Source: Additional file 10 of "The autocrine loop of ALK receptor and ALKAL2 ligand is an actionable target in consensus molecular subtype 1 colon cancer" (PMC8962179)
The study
The authors grow human colorectal cancer cell lines of different molecular subtypes, flat and as 3D spheroids, and test what blocking the receptor tyrosine kinase ALK with the drugs crizotinib or alectinib does to them.

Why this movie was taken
It is one of six time-lapse files (10 to 15) from the IncuCyte spheroid assay. Cells, most likely LoVo, were seeded in a 96-well plate over 0.6% agar, so that they stay in suspension. Grey is bright-field; green is a dye added at seeding, either Cytotox Green (reports cytotoxicity) or Caspase-3/7 Green (reports apoptosis); which one is not stated. The treatment is not labelled either: as the first file it may be the untreated control, but crizotinib (50 to 1000 nM) cannot be excluded. Single panel, field 1.75 x 1.29 mm, scale bar 400 µm. The printed clock runs from 0 to 7 d 16 h, about 4 h per frame.

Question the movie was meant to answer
How do the size and shape of the cell aggregates and the green signal change over time, and where is the signal?

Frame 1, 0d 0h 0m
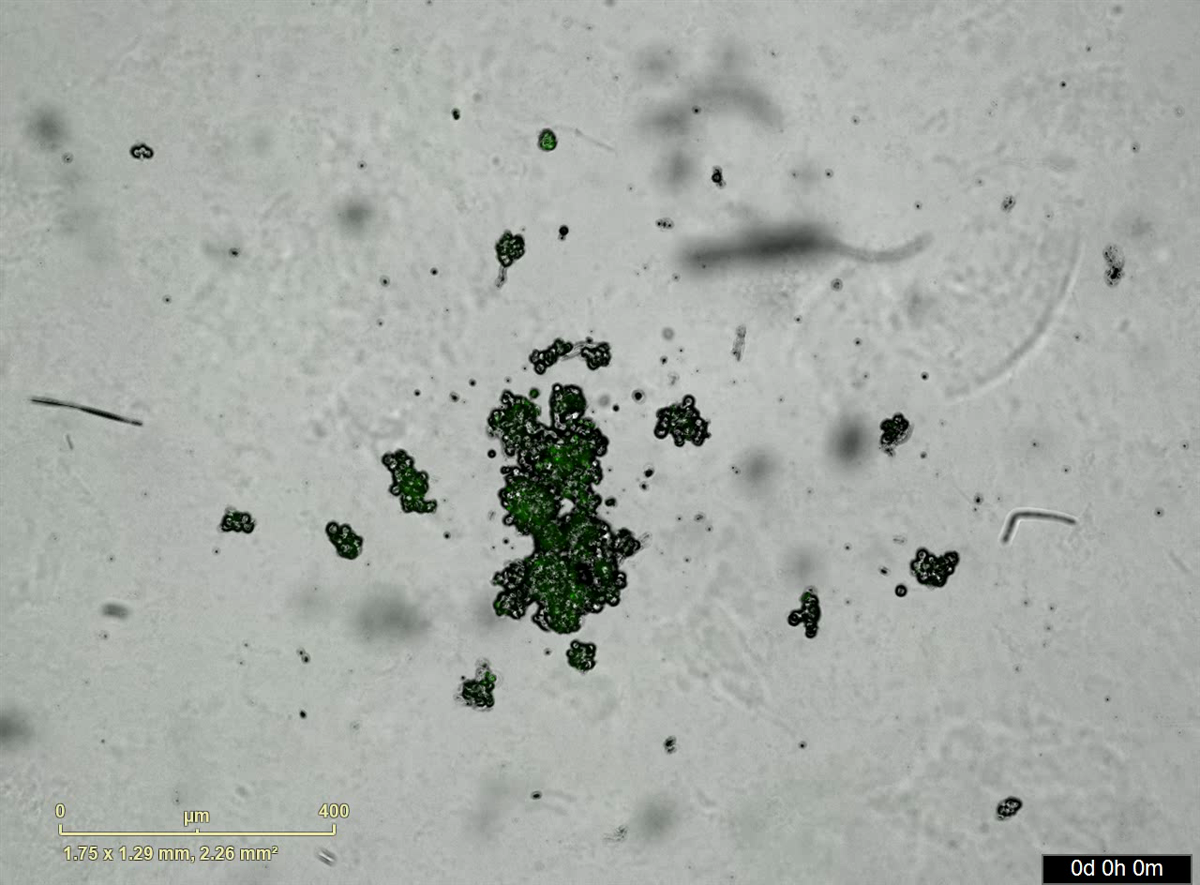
These are human colorectal cancer cells, most likely LoVo, kept off the substrate by agar. Without integrin anchorage, normal epithelial cells tend to die by anoikis, whereas carcinoma cells can survive by holding on to one another, usually through cadherin junctions, and can then proliferate and compact into a spheroid. In other work, ALK activated by its ligand ALKAL2 feeds survival and growth pathways such as PI3K-AKT and MAPK. The experiment asks whether aggregates still grow and stay alive when ALK is blocked, though this well may be untreated. The dye reports either loss of membrane integrity or caspase-3/7 activity, so its signal marks damaged or dying cells.

At the start the cells are already joined, but loosely. The main aggregate, roughly 200 by 370 µm, is a chain of lobes with a gap still open between them, and individual round cells bulge from its edge, so it has not yet compacted. Small clusters and single cells or debris lie around it, not yet incorporated. The dye signal is weak and patchy, mostly over the thicker lobes, with one brighter isolated cell or small clump. It probably reflects some cells injured during handling plus background in thick regions, and serves as the baseline.

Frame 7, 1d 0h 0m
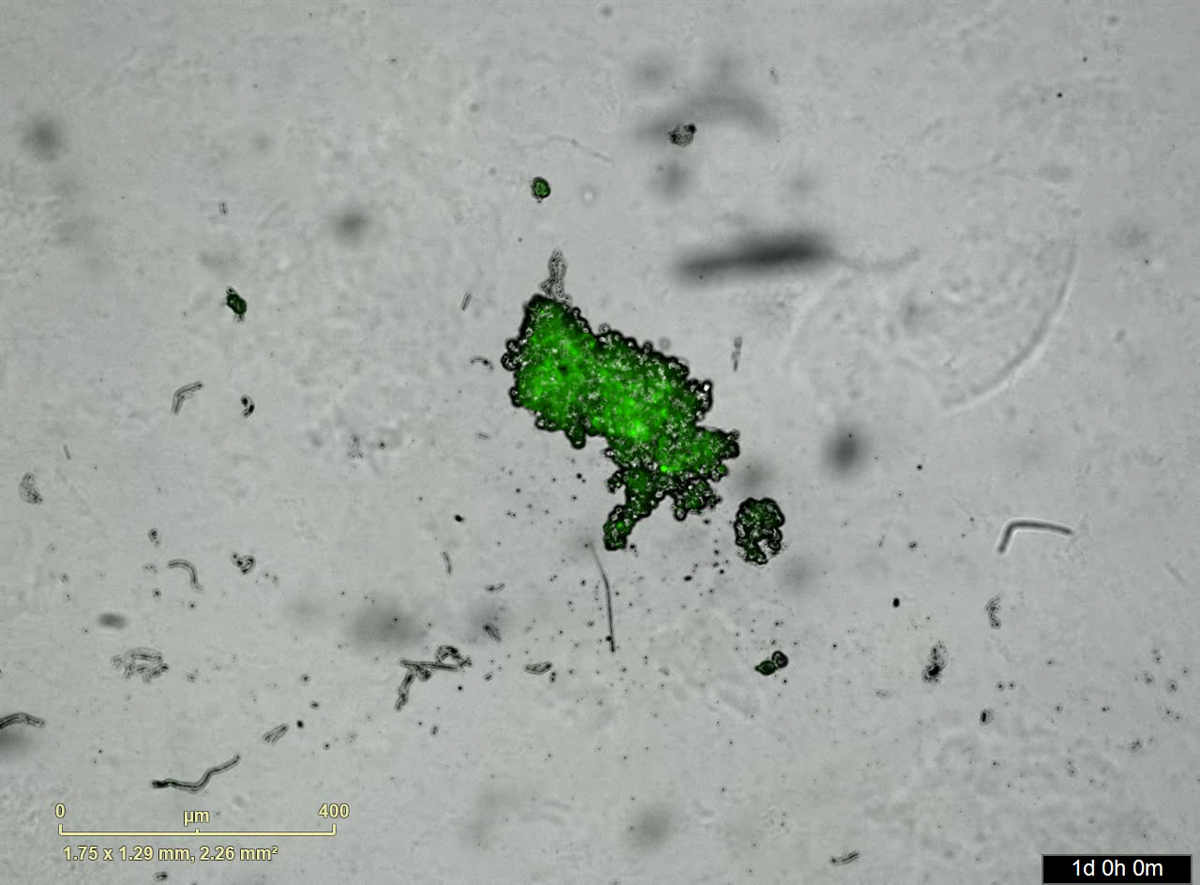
The cells are consolidating into one cohesive aggregate by adhesion, while the death dye accumulates inside it. Fusion starts at once: within 4 h the gap between the lobes closes and about half of the surrounding clusters disappear, most likely taken up as the mass sweeps past them. More clusters attach from about 8 h and stay as side arms, so few satellites remain by one day. The aggregate turns and shifts between time points as a whole, probably carried by fluid rather than crawling. It is still about 400 µm long and knobbly, with round cells along its edge, so fusion has outpaced compaction. The main mass gains about a quarter in outline (0.050 to 0.064 mm²), but mass and satellites together cover no more area than at the start, so there is no clear net growth.

Dye signal rises progressively, in patches through the thicker body, while the edge cells and arms stay dimmer. More cells are probably becoming dye-positive, although stacking of cells also adds brightness. At under 200 µm wide, the body is probably too thin for a classic oxygen-starved core: in colorectal HT29 spheroids, hypoxia appears above about 200 µm and a dying core only above about 500 µm (PMC5352092). Anoikis, seeding damage or drug are likelier causes. The mass nevertheless holds together, which suggests that many cells remain viable.

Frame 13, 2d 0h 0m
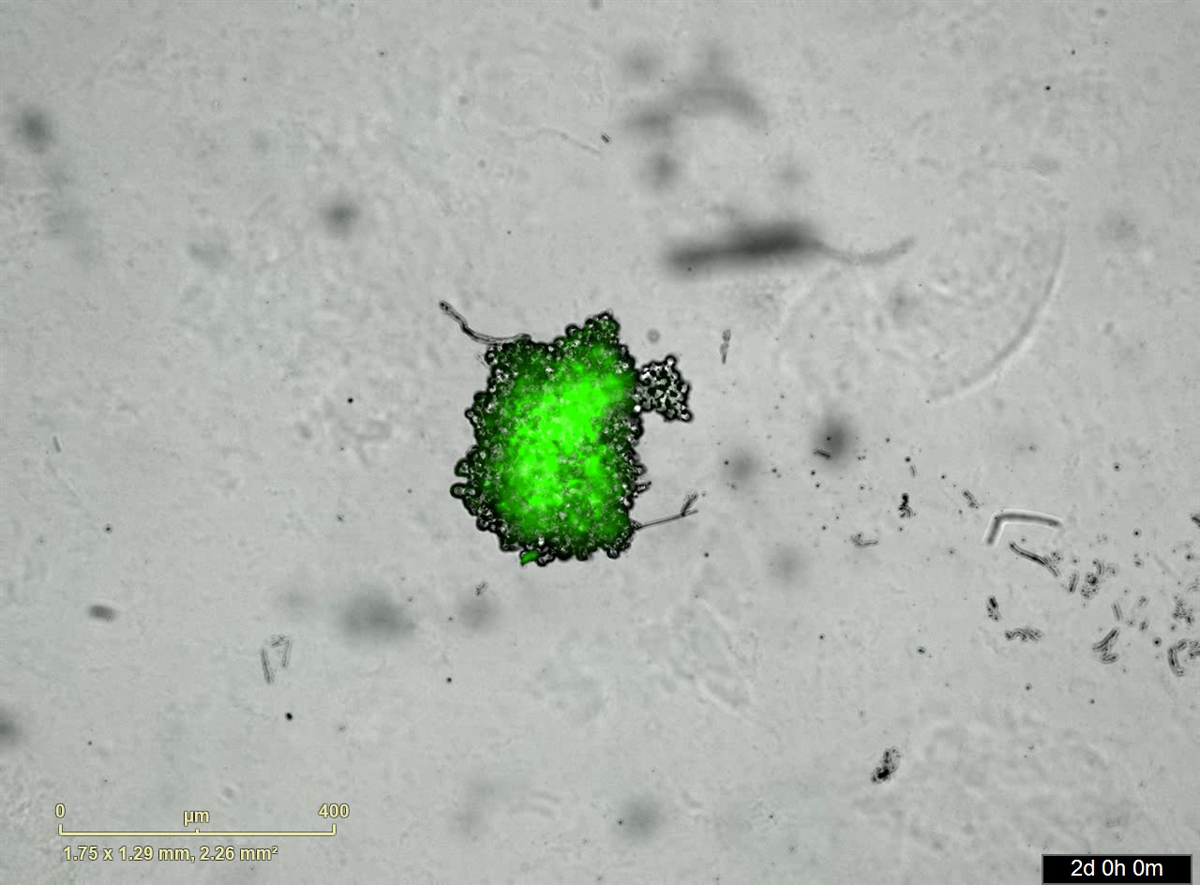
The aggregate is rounding up into a thicker, more unified body and probably gaining living cells, while dye-positive cells concentrate in its interior. The neighbouring cluster joins a side arm by 1d 4h, and the arms are drawn into the main mass over the next 4 to 8 h, as expected if cell-cell adhesion and cortical tension reduce exposed surface. At 1d 16h the mass comes to rest beside the small dye-positive clump that had stayed apart since seeding; a bright clump then sits on the rim at day 2, probably the same cells, now captured. The mass passes through a kidney shape, and by day 2 it is a blockier body of about 260 by 350 µm. The total area covered by cells, satellites included, rises from about 0.073 to 0.082 mm² over the day, more than capture can explain, so proliferation is likely, though reorientation or flattening could contribute.

Dye signal intensifies centrally, but most of the rim of round cells and a thin side cluster stay nearly negative. Death therefore appears to be confined largely to the interior, where dying cells may be trapped and nutrients are beginning to run short; greater thickness also adds brightness. A persistent low-signal rim argues against uniform killing, but does not identify the treatment.

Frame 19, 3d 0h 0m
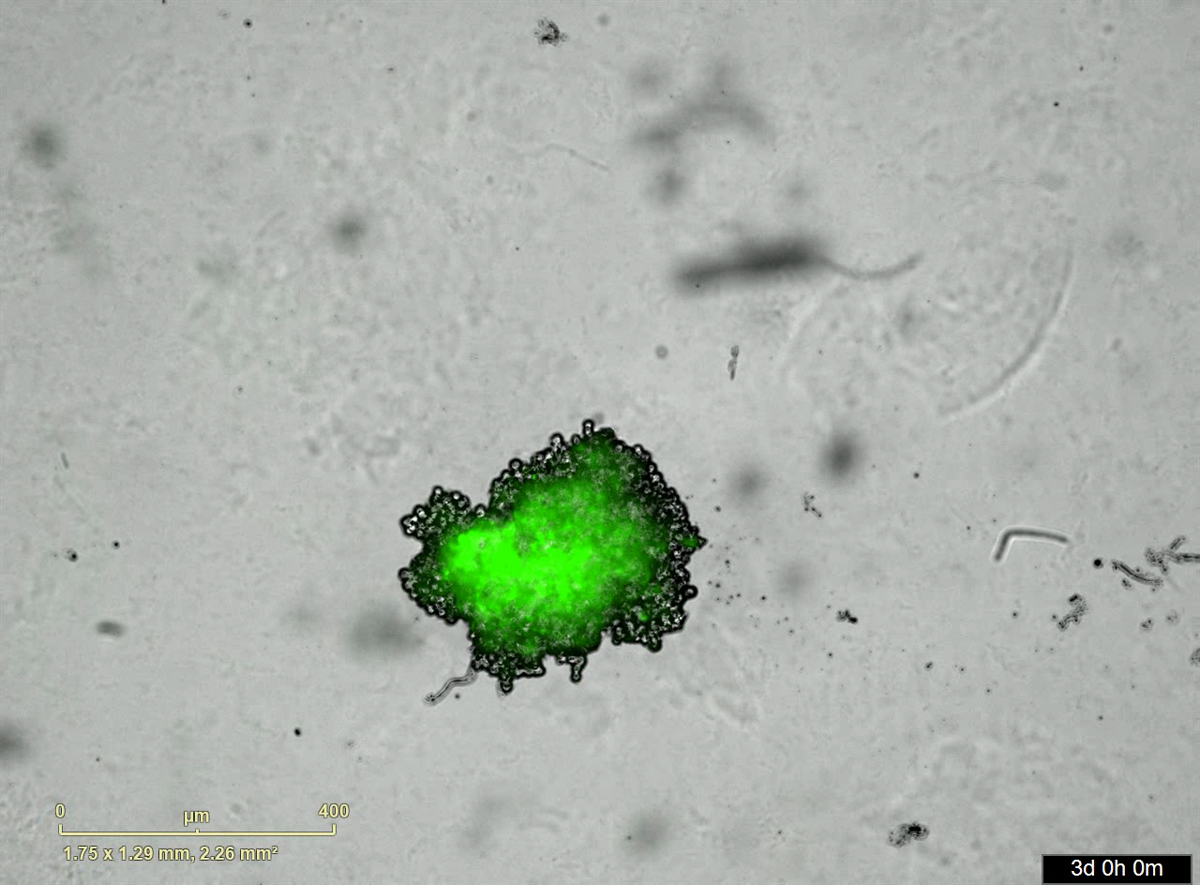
Living cells at the edge are probably still proliferating, so the aggregate grows faster than death spreads through it. The outline widens gradually over the day to about 445 by 395 µm including its lobes, and no sizeable new cluster visibly joins, which makes division a likelier cause than at day 2. Flattening or a change of view as the mass turns could still contribute.

The rim of round, nearly dye-negative cells thickens in places and pushes out short buds. The side cluster stays attached and low in signal, its base becoming broader and less distinct. The smooth rounding suggested earlier has therefore not continued: cells at the surface probably divide faster than adhesion and tension can pull them into a compact sphere.

Dye-positive cells remain in the interior, brightest toward one end by day 3. Trapped dead cells and limited nutrients both fit, but saturated signal and tissue thickness prevent a death-rate estimate. Net growth here argues against strong growth arrest, without ruling out low-dose crizotinib.

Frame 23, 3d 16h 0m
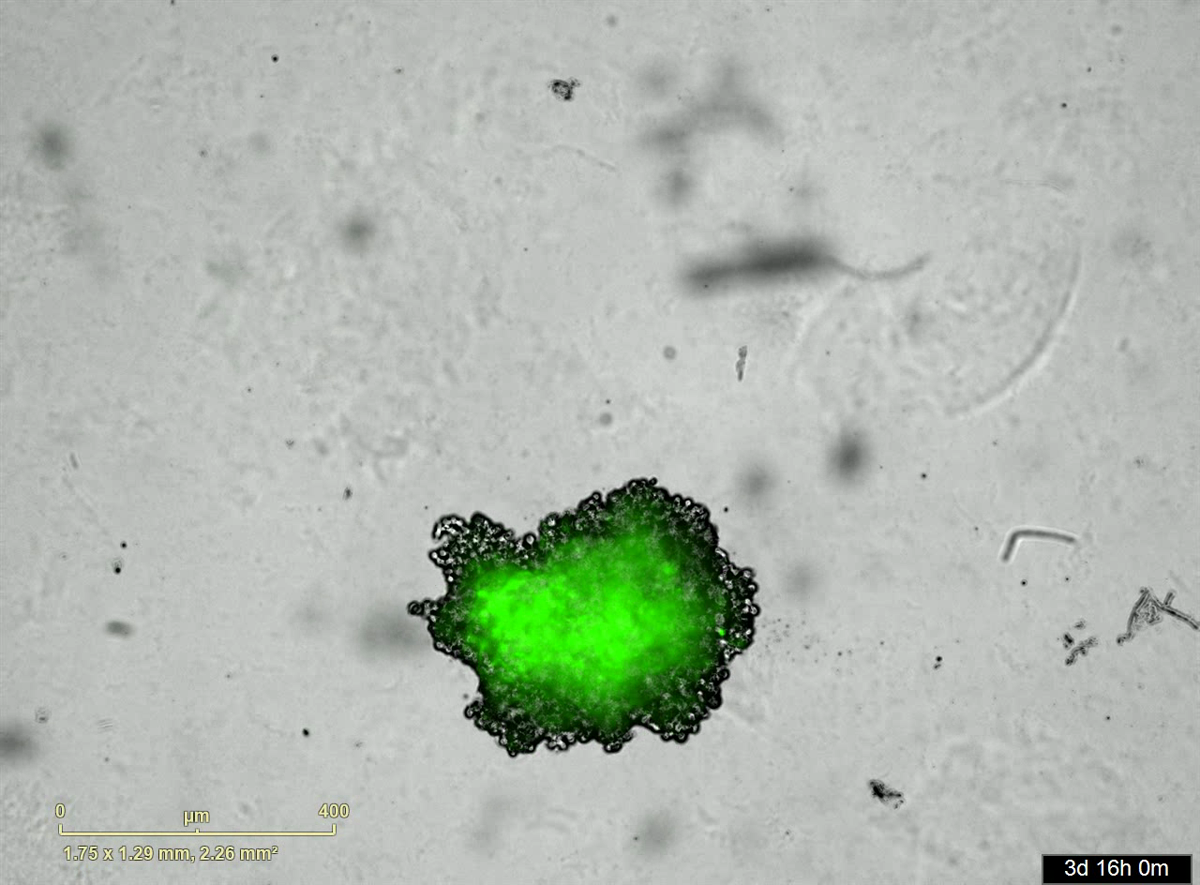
The aggregate keeps growing while its dye-positive interior enlarges, so proliferation at the surface probably still outpaces death. Over 16 h it reaches about 515 by 405 µm including projections. No sizeable cluster joins, which favours division, although turning or flattening may add some width.

The aggregate is also partly smoothing. A lobe set off by a cleft at 3d 4h to 12h has largely merged with its neighbours by 3d 16h, and the slender buds on that side are gone. Adhesion and tension, together with cells filling the gap, could do this. The low-signal side cluster remains distinct and a small new bud projects nearby, so compaction is still incomplete.

Bright dye signal now spans more of the interior rather than being strongest at one end, while most rim cells stay nearly negative. In other spheroids this width can limit oxygen and nutrients inside, so a diffusion-limited core is becoming more plausible; retained dead cells and thickness still contribute. Low-dose drug cannot be excluded.

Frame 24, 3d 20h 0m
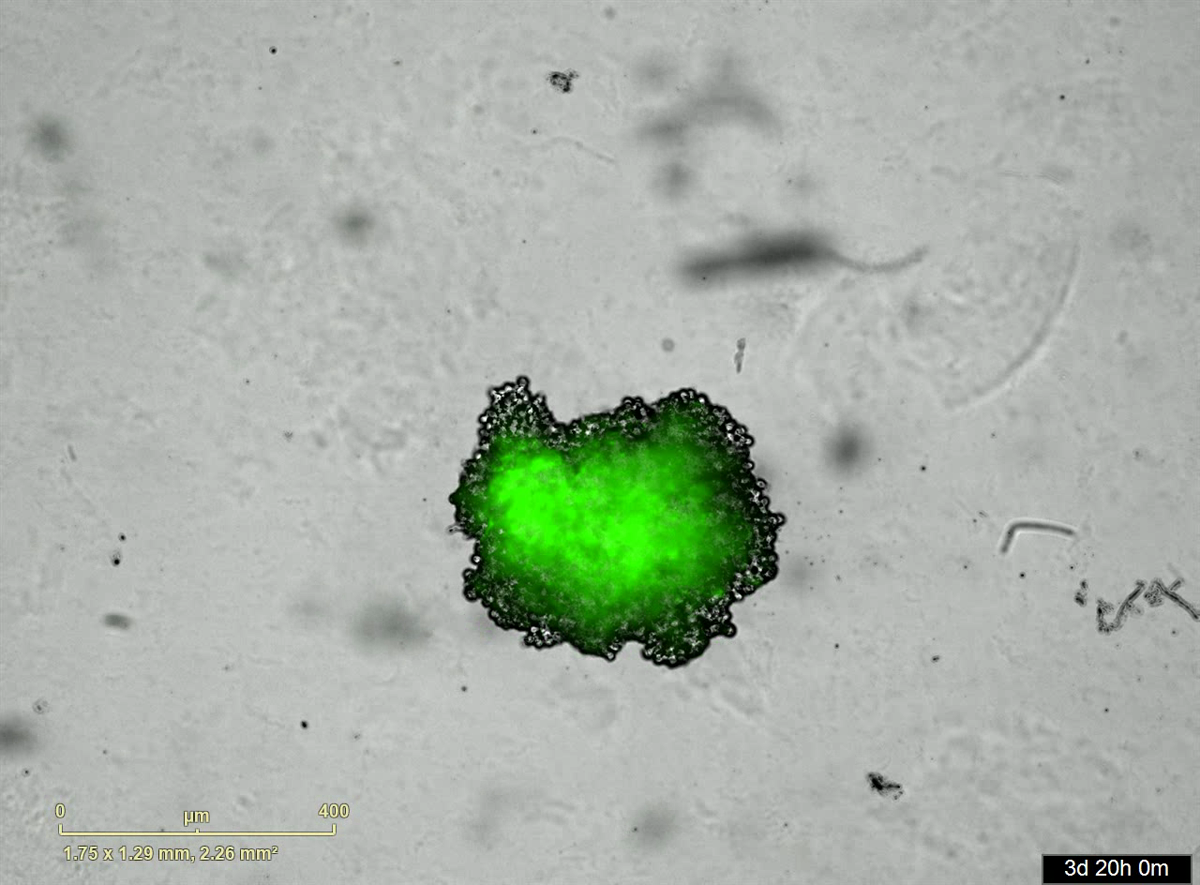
The aggregate behaves as one cohesive, unanchored tissue and keeps growing. Over 4 h it drifts about 140 µm and turns by roughly 15 to 20 degrees, while the low-signal side cluster and the bright interior turn with it. Debris on the agar barely moves, so fluid is probably carrying the aggregate rather than cells crawling. Adhesion is strong enough to keep even the projecting cluster attached.

The longest dimension is slightly shorter, yet the projected area, which in-plane turning does not alter, rises by about 6%, from 0.142 to 0.150 mm². Continued division fits, although tilt could account for so small a step. The outline becomes smoother: the small bud is reduced to a blunt bump and the hollow beside it is shallower. Cells there may have been drawn into the mass, though a changed view could do the same.

Dye-positive cells still fill the interior, without a clear advance into the largely negative rim. Surface cells therefore remain mostly intact or non-apoptotic, depending on the dye, which continues to favour localized interior death over uniform killing.

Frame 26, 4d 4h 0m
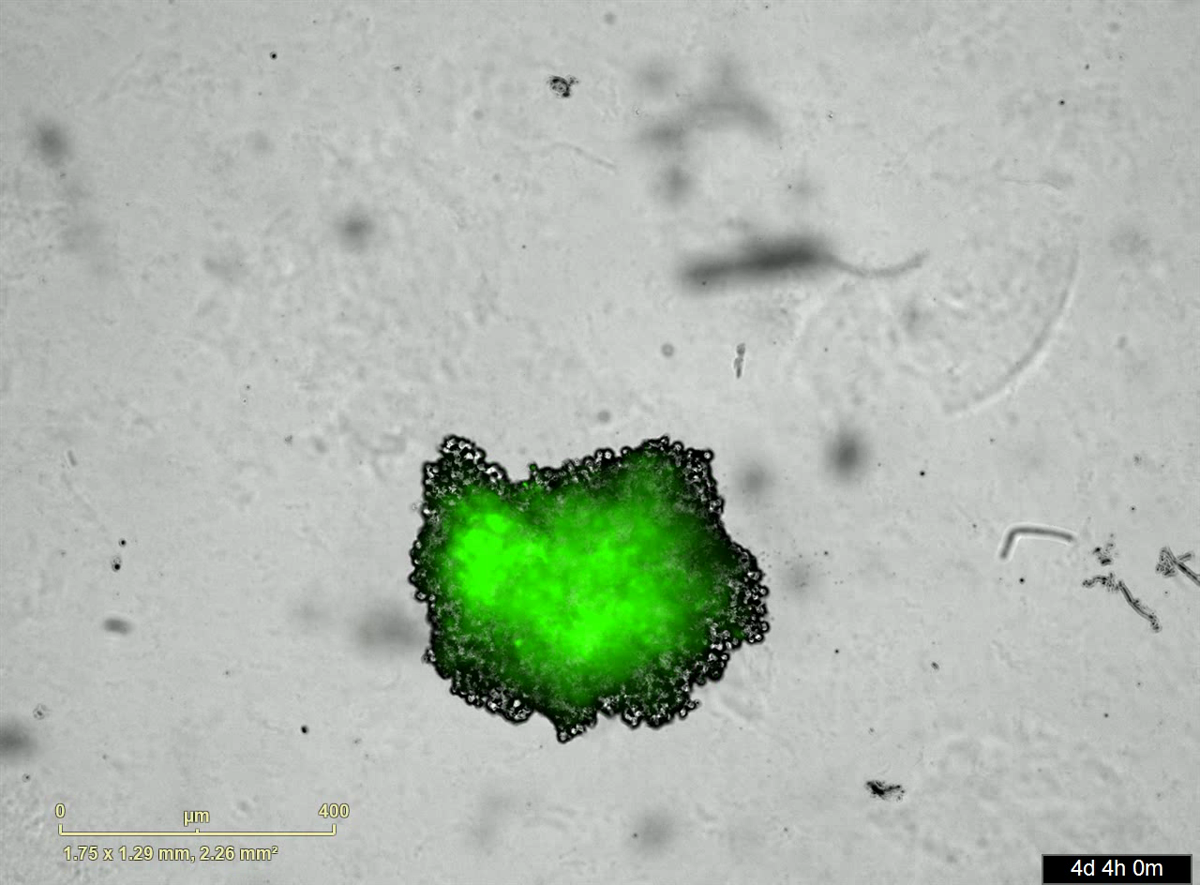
The aggregate is probably still gaining cells at its surface. It rocks by roughly 20 to 25 degrees by 4d and turns back by 4d 4h, while drifting about 100 µm in total, so its orientation nearly matches that at 3d 20h. Between these similar views the outline grows from about 485 by 420 to 525 by 445 µm with no cluster joining, which favours proliferation, although flattening or tilt could account for some of it.

Growth is uneven. Nearly dye-negative rim cells bulge further along the flank opposite the side cluster, leaving a shallow concavity beside the bulge. The side cluster remains distinct and the mass keeps its lobes, so adhesion is holding the cells together without rounding them into a sphere.

The dye-positive interior widens in step with the whole: its bright area and the outline both rise by about 15%, so the low-signal margin keeps its width. Its two brightest regions persist. A few small positive spots near the edge suggest scattered death among rim cells, but no general loss of the living shell.

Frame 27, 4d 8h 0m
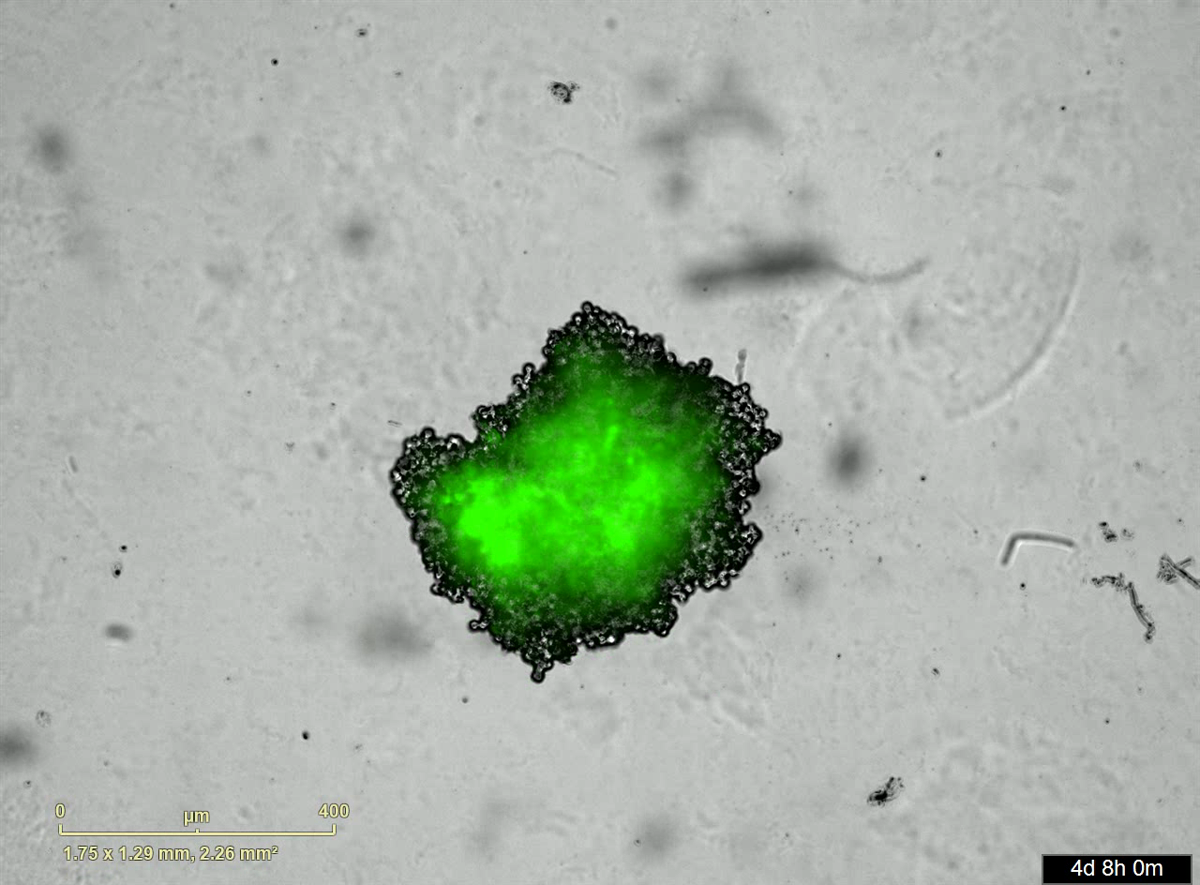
The aggregate is probably still adding living cells, and the whole body widens while small outgrowths roughen its edge. It drifts about 130 µm and turns by roughly 35 degrees as one body. Its projected area, which in-plane turning does not alter, rises by about 9%, from 0.173 to 0.189 mm². The smooth body without its projections widens by nearly as much, so the outgrowths supply only a small part of the gain. So large a step in 4 h probably includes some tilt or flattening as well as division.

Small groups of round, nearly dye-negative cells now project from the edge beside the side cluster, a new slender bud stands out elsewhere, and neighbouring lobes remain separated by notches. Local division with incomplete pulling-in by adhesion fits this, though a changed view could expose cells already there.

The two brightest dye-positive regions turn with the mass and stay interior. A positive spot in the notch beside the side cluster persists, as expected for retained dead or dying cells, while the low-signal rim remains intact.

